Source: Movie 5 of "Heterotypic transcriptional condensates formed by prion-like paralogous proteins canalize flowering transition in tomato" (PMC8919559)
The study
The authors examine how related tomato ALOG proteins (TMF and its family members, TFAMs) act in the shoot meristem before flowering. They combine mutant plants, imaging in cells and tests of purified proteins, asking among other things how the proteins behave in solution.

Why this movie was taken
It is one of three matching photobleaching (FRAP) movies, one each for TFAM1, TFAM2 and TFAM3; this one is TFAM2. There are no cells: GFP-TFAM2 was made in E. coli, purified and diluted in Tris buffer with NaCl, then imaged by confocal microscopy in a multiwell plate. Green is GFP-TFAM2. Parts of the protein assemblies are bleached with a laser and then followed. Single panel. White arrows were added by the authors; they probably mark the bleached spots, but no legend says so. Exact protein and salt concentrations, frame interval and bleach time are not given for this movie, and no clock is printed. Scale bar 10 µm.

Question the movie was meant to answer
What happens to the GFP signal in the bleached regions over time after bleaching?

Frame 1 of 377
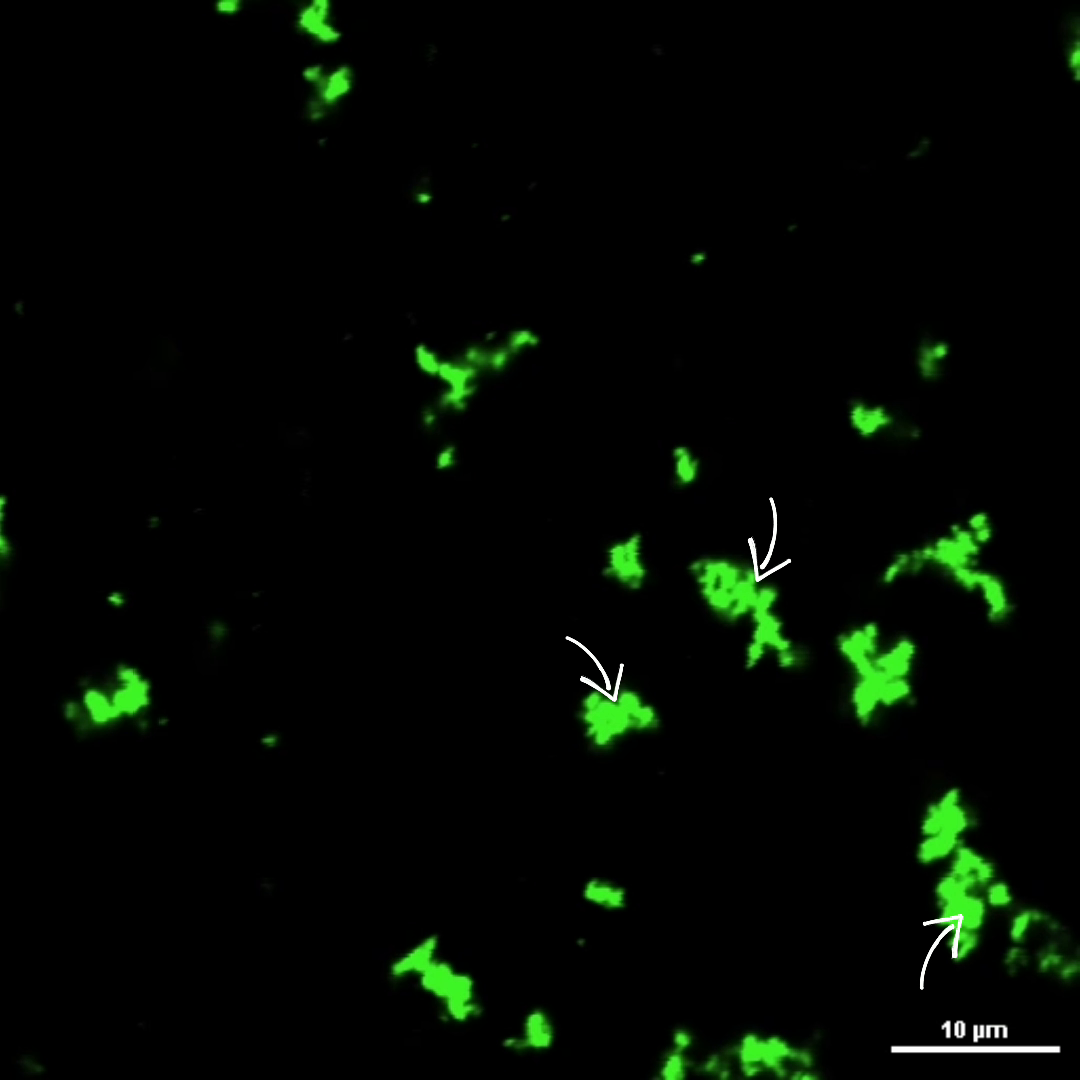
GFP-TFAM2, purified from bacteria, has assembled in plain salt buffer into dense clusters, so the protein needs no other plant component to self-associate. TFAM2 belongs to the ALOG family of DNA-binding transcription factors, whose member TMF keeps the tomato shoot meristem from flowering too early. From other work, TMF forms condensates through its disordered regions, helped by disulfide bonds between cysteines; TFAM2 may use similar contacts.

The clusters are irregular and branched, several micrometres across, and look like small lobes stuck end to end. A freely flowing liquid would fuse and round up, so these lobes probably adhere faster than they relax, as in a gel or a loose aggregate, though shape alone cannot settle this. The surrounding solution looks almost dark, so most visible protein is in the clusters, but a dilute soluble pool could fall below the display range.

Photobleaching will test mobility. Bleached GFP does not regain fluorescence appreciably, so recovery would require unbleached TFAM2 to move in from the rest of the cluster or from solution; a lasting dark spot would mean bound, immobile protein. The three arrowed clusters still look bright, with no clear bleached gap, so this is probably the pre-bleach state. Near-saturated signal could hide modest internal differences.

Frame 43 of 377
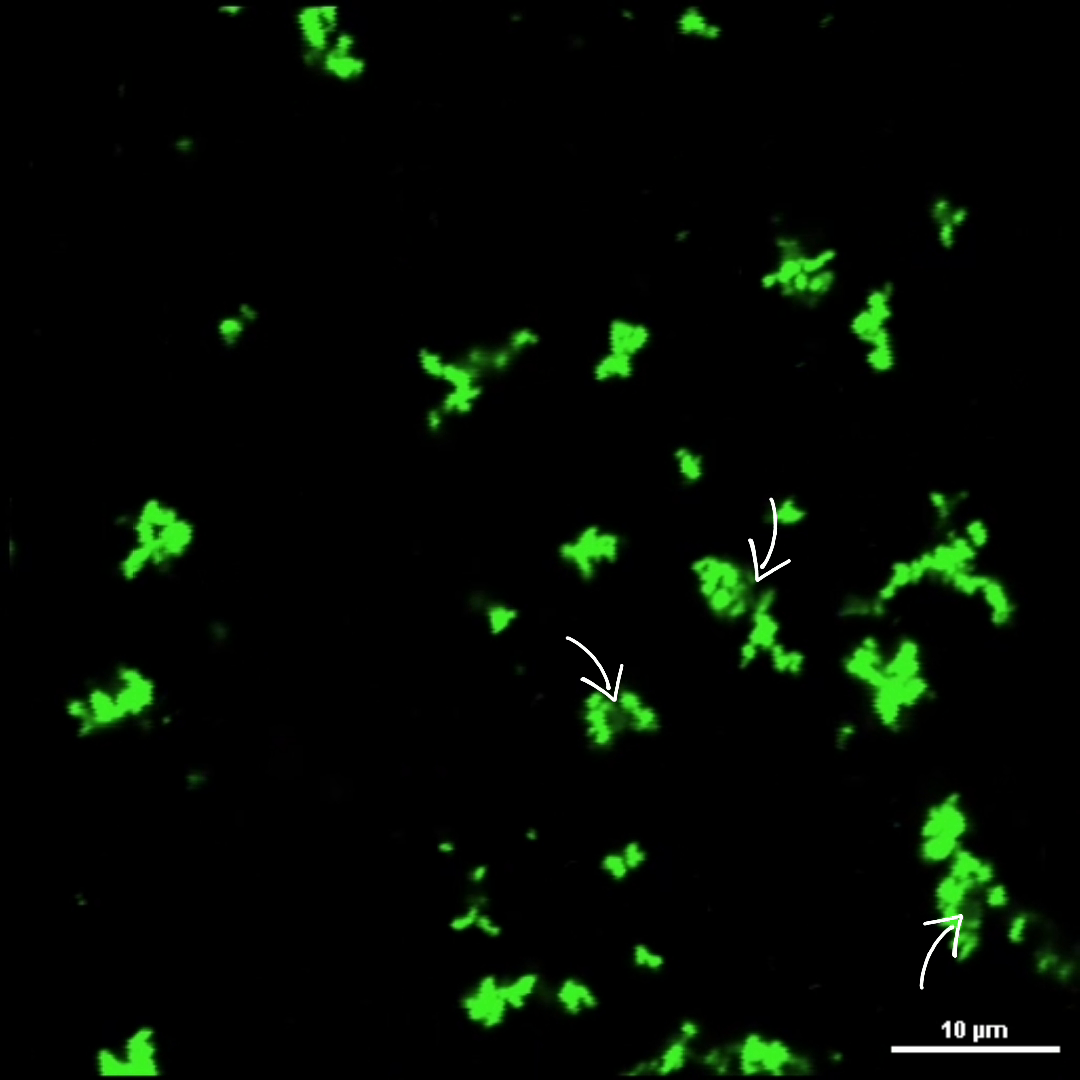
TFAM2 is already exchanging within the bleached clusters. The laser has bleached one spot, roughly 1.5 µm across, in each arrowed cluster between frames 1 and 2, confirming that the first frame was pre-bleach and that the arrows mark the targets. At frame 2 the gaps are almost black; by frame 43 a faint signal fills all three, regaining about a fifth of the displayed signal lost. The rise is fastest at first, as expected when a mobile pool exchanges.

The gaps brighten throughout, with no bright front advancing from the lobes. TFAM2 may therefore be entering from solution or from above and below, or mixing inside faster than it enters. GFP can also revert from a dark state and mimic fast recovery [PMC4169462]. The lobes keep their outlines, so protein can turn over while the architecture holds, as in a dynamic gel.

Elsewhere, unbleached clusters drift, turn and enter the focal plane, while others stay put, probably stuck to the well bottom.

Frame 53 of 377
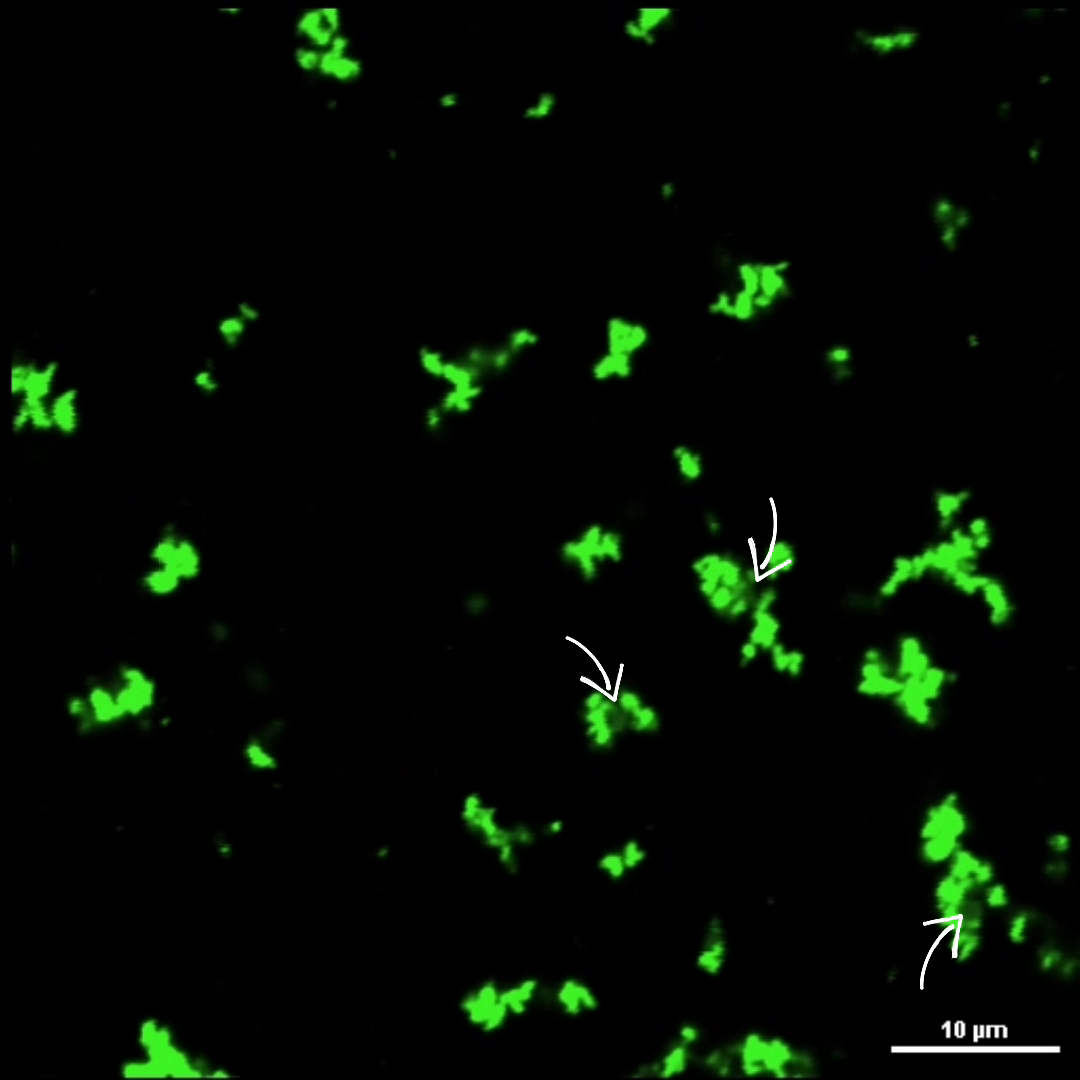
TFAM2 keeps entering the bleached regions: the faint signal in all three gaps rises slightly again, to nearly a quarter of what bleaching removed, while the bordering lobes keep their shapes. The gain over these ten frames is small, so the early fast phase is already slowing. This fits a mobile fraction exchanging among molecules held by longer-lived contacts.

Near the uppermost bleached spot, an unbleached cluster drifts down from above and stops beside the gap by about frame 51. It may be sticking to the bleached assembly, as aggregates grow by collision, or simply resting close by. It keeps a distinct bright body and does not spread into the gap, and the two sites without such a neighbour brighten just as much, so exchange rather than the newcomer explains the signal.

Free clusters continue to tumble, probably by Brownian motion and perhaps slight fluid flow. A ring-like one turns, nearly leaves the focal plane and seems to return with a compact profile, so its changing outline probably reflects rotation rather than remodelling.

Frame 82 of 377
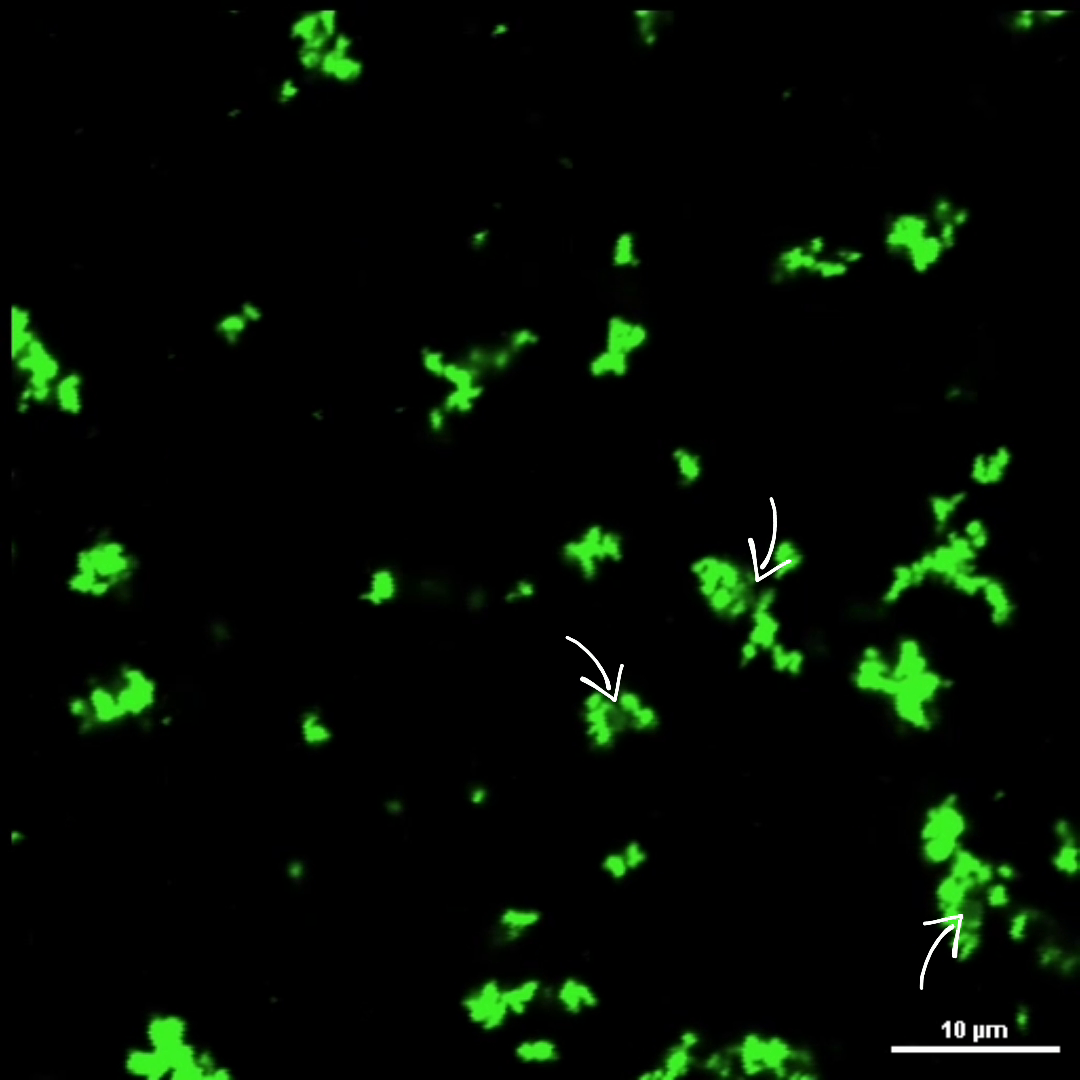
TFAM2 continues to refill the three bleached regions, now slowly: about a quarter to three tenths of the lost signal has returned by frame 82, up from nearly a quarter at frame 53. The lobes at their edges keep their shapes and the gaps stay clearly dimmer than their surroundings, so part of the protein exchanges while much of it has not yet been replaced. The cluster beside the uppermost gap has shifted only slightly and remains a separate body, so it has not fused with the assembly.

Meanwhile, some drifting clusters come to rest. One large cluster moves sideways by frame 58 and then stays put; a small one settles by about frame 67, and another stops beside a large branched assembly by frame 63. They are probably adhering to the well bottom, or in the last case perhaps to the assembly itself. None rounds up after stopping, which suggests sticky material whose shape relaxes slowly. Other branched clusters keep tumbling through the focal plane.

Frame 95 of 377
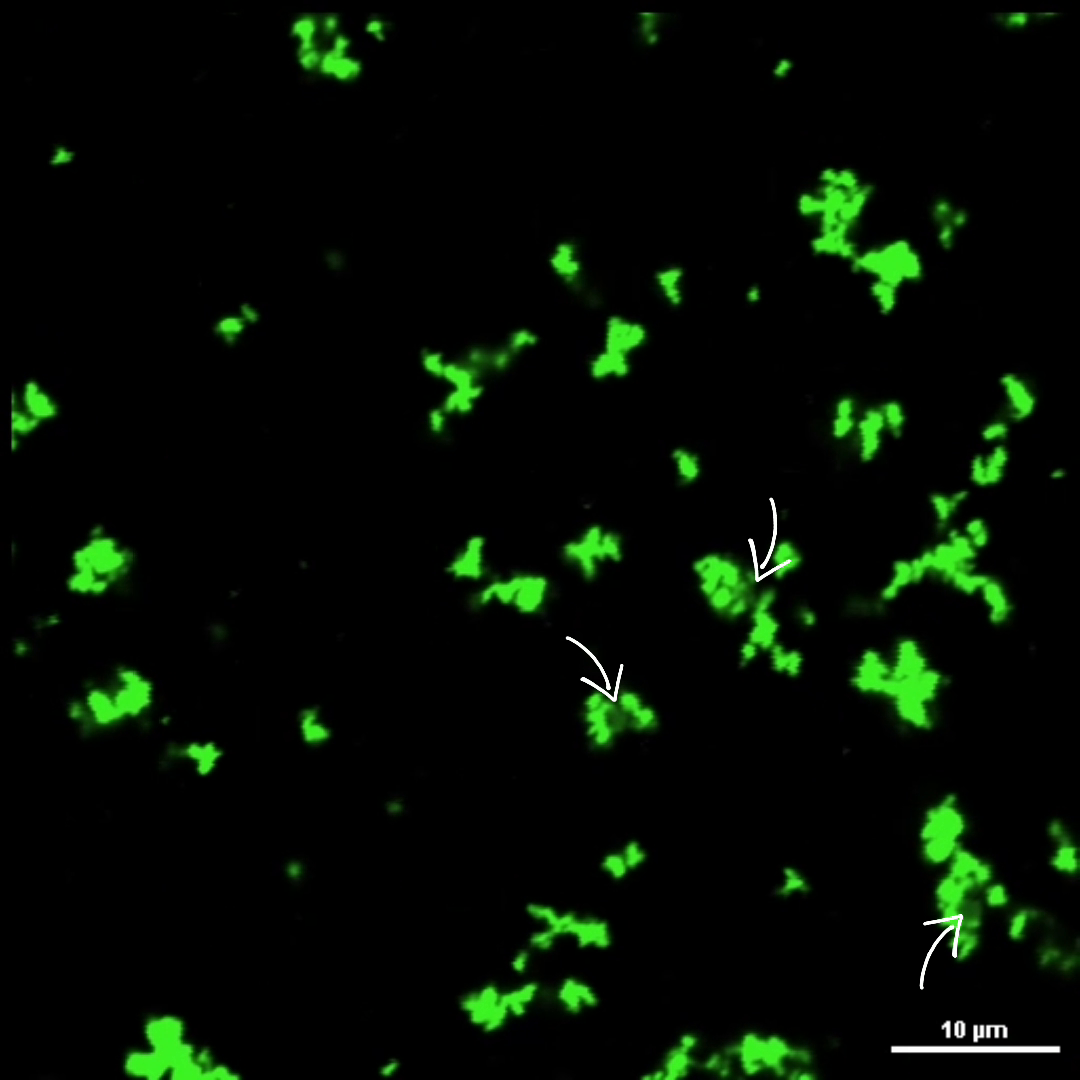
TFAM2 in the three bleached regions is still exchanging, but the gain since frame 82 is barely visible: each gap now holds a little under a third of the lost signal, and its bordering lobes keep their shapes through frame 95. The neighbour beside the uppermost gap also stays separate. A slowing, partial recovery fits a mobile pool within a longer-lived network.

Contact between clusters does not look automatic. A small cluster appears beside the uppermost bleached assembly at frame 84 and is gone from there by frame 86, so it either did not touch or did not bind firmly, perhaps passing at a different depth.

Several free clusters drift into focus, including a three-lobed one by frame 93. Far above the bleached sites, a large branched cluster comes to meet another compact one at frame 95. They may be starting to stick, but a single frame cannot separate adhesion from overlap. Both keep distinct lobes, so they have not coalesced. These arrivals probably reflect drift or settling rather than new assembly from soluble TFAM2.

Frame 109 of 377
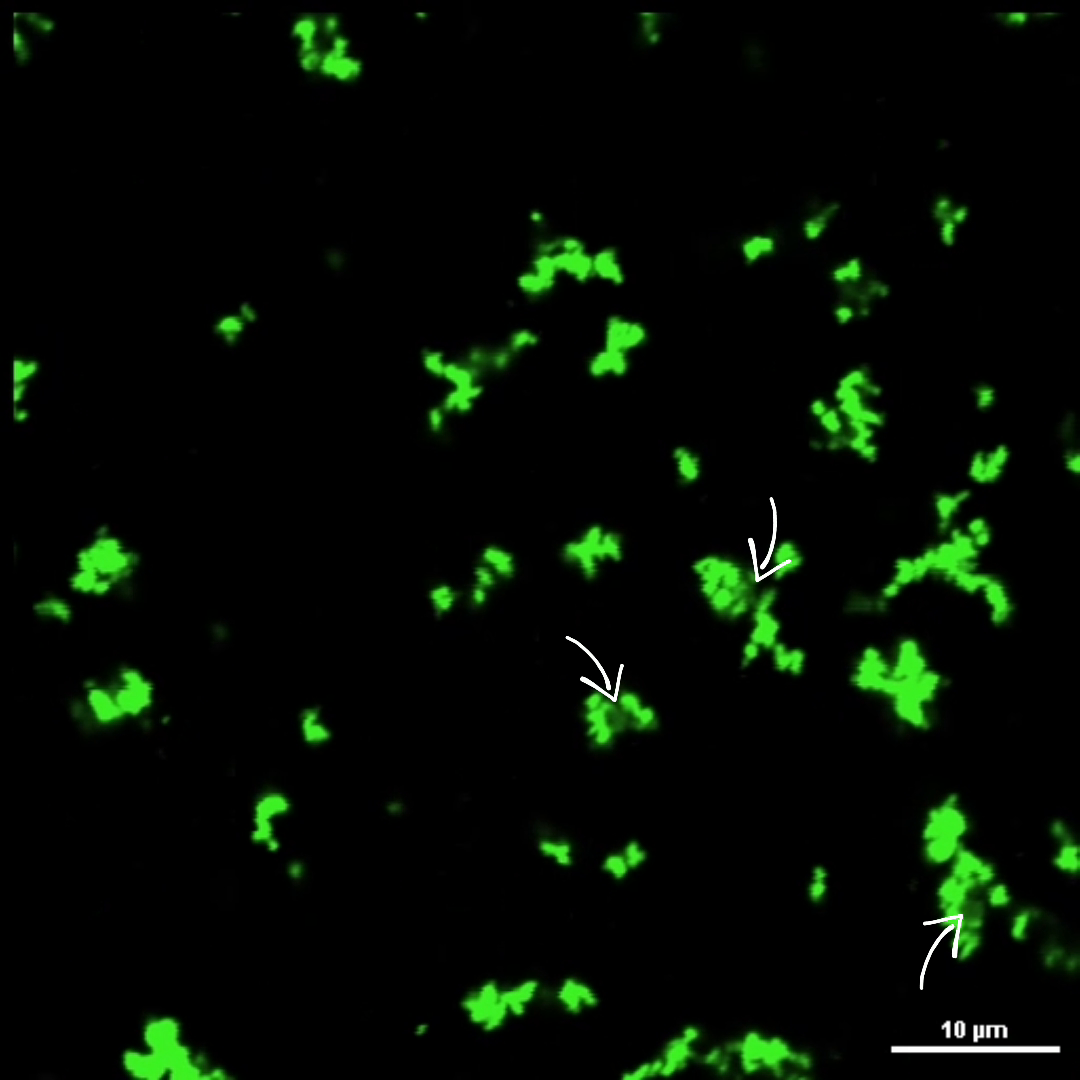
TFAM2 adds a little more signal to all three bleached regions between frames 95 and 109, bringing the regained share to nearly a third of what was lost. Attached clusters nearby hold their outlines and brightness, so focal drift is unlikely to create this rise, although saturated signal would mask small losses in the donors. The lobes do not close in, so protein is being exchanged rather than the gap being squeezed shut.

The possible joining seen at frame 95 has not produced a merged body. The two clusters show a gap by frame 100, look close again at 102, then appear as separate, fainter pieces by 107. They either met only briefly or remain linked out of plane while tumbling; they clearly did not coalesce.

Other free clusters behave like rigid, branched bodies turning through the optical section. The three-lobed one fades at frame 100, and a broader branched cluster is in its place by 107, probably the same body in another orientation. A wide assembly likewise enters focus in the upper centre by 109, more likely by drift or rotation than by new growth.

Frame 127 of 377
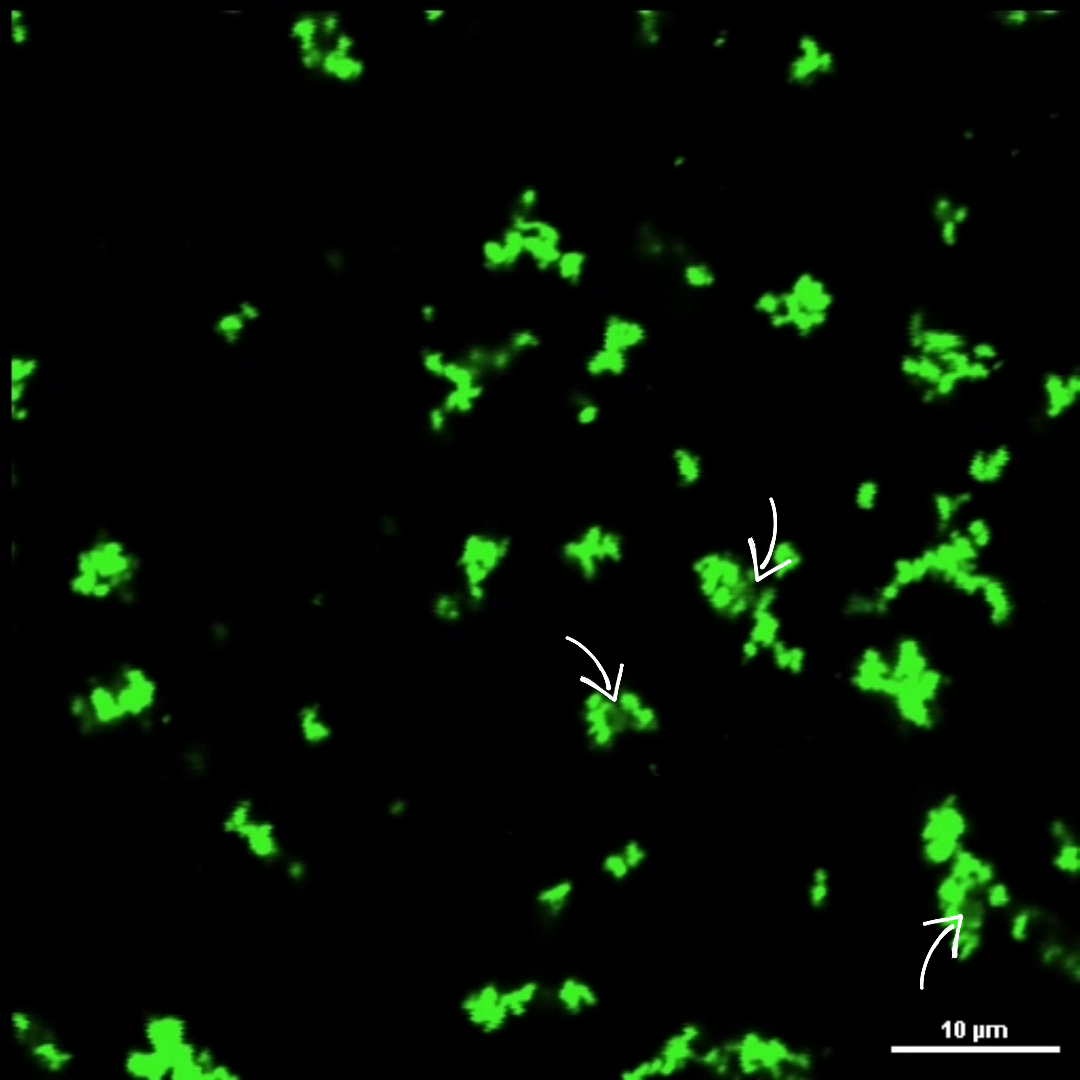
TFAM2 exchange in the bleached regions is now very slow: all three gaps stay clearly dimmer than their surroundings, at about three tenths to a third of the lost signal, gaining hardly anything since frame 109, and the lobes around them keep their shapes. Small clusters pass close to the uppermost bleached assembly around frames 118 to 121 without staying or sharply brightening its gap, so passing material has not produced a false recovery.

The clearest change is a free cluster coming to rest. A lobed body comes into focus above and to the right of the uppermost bleached site by frame 115, then holds nearly the same position and outline through 127. It has probably stuck to the well bottom, and its lobes do not merge or round up after stopping, again suggesting that cluster shape relaxes slowly.

The wide upper-centre assembly breaks into faint pieces by frame 115, and a similar arched body is there at 127. If it is the same one, it turned or moved through the focal plane with its architecture intact, rather than dissolving and reassembling.

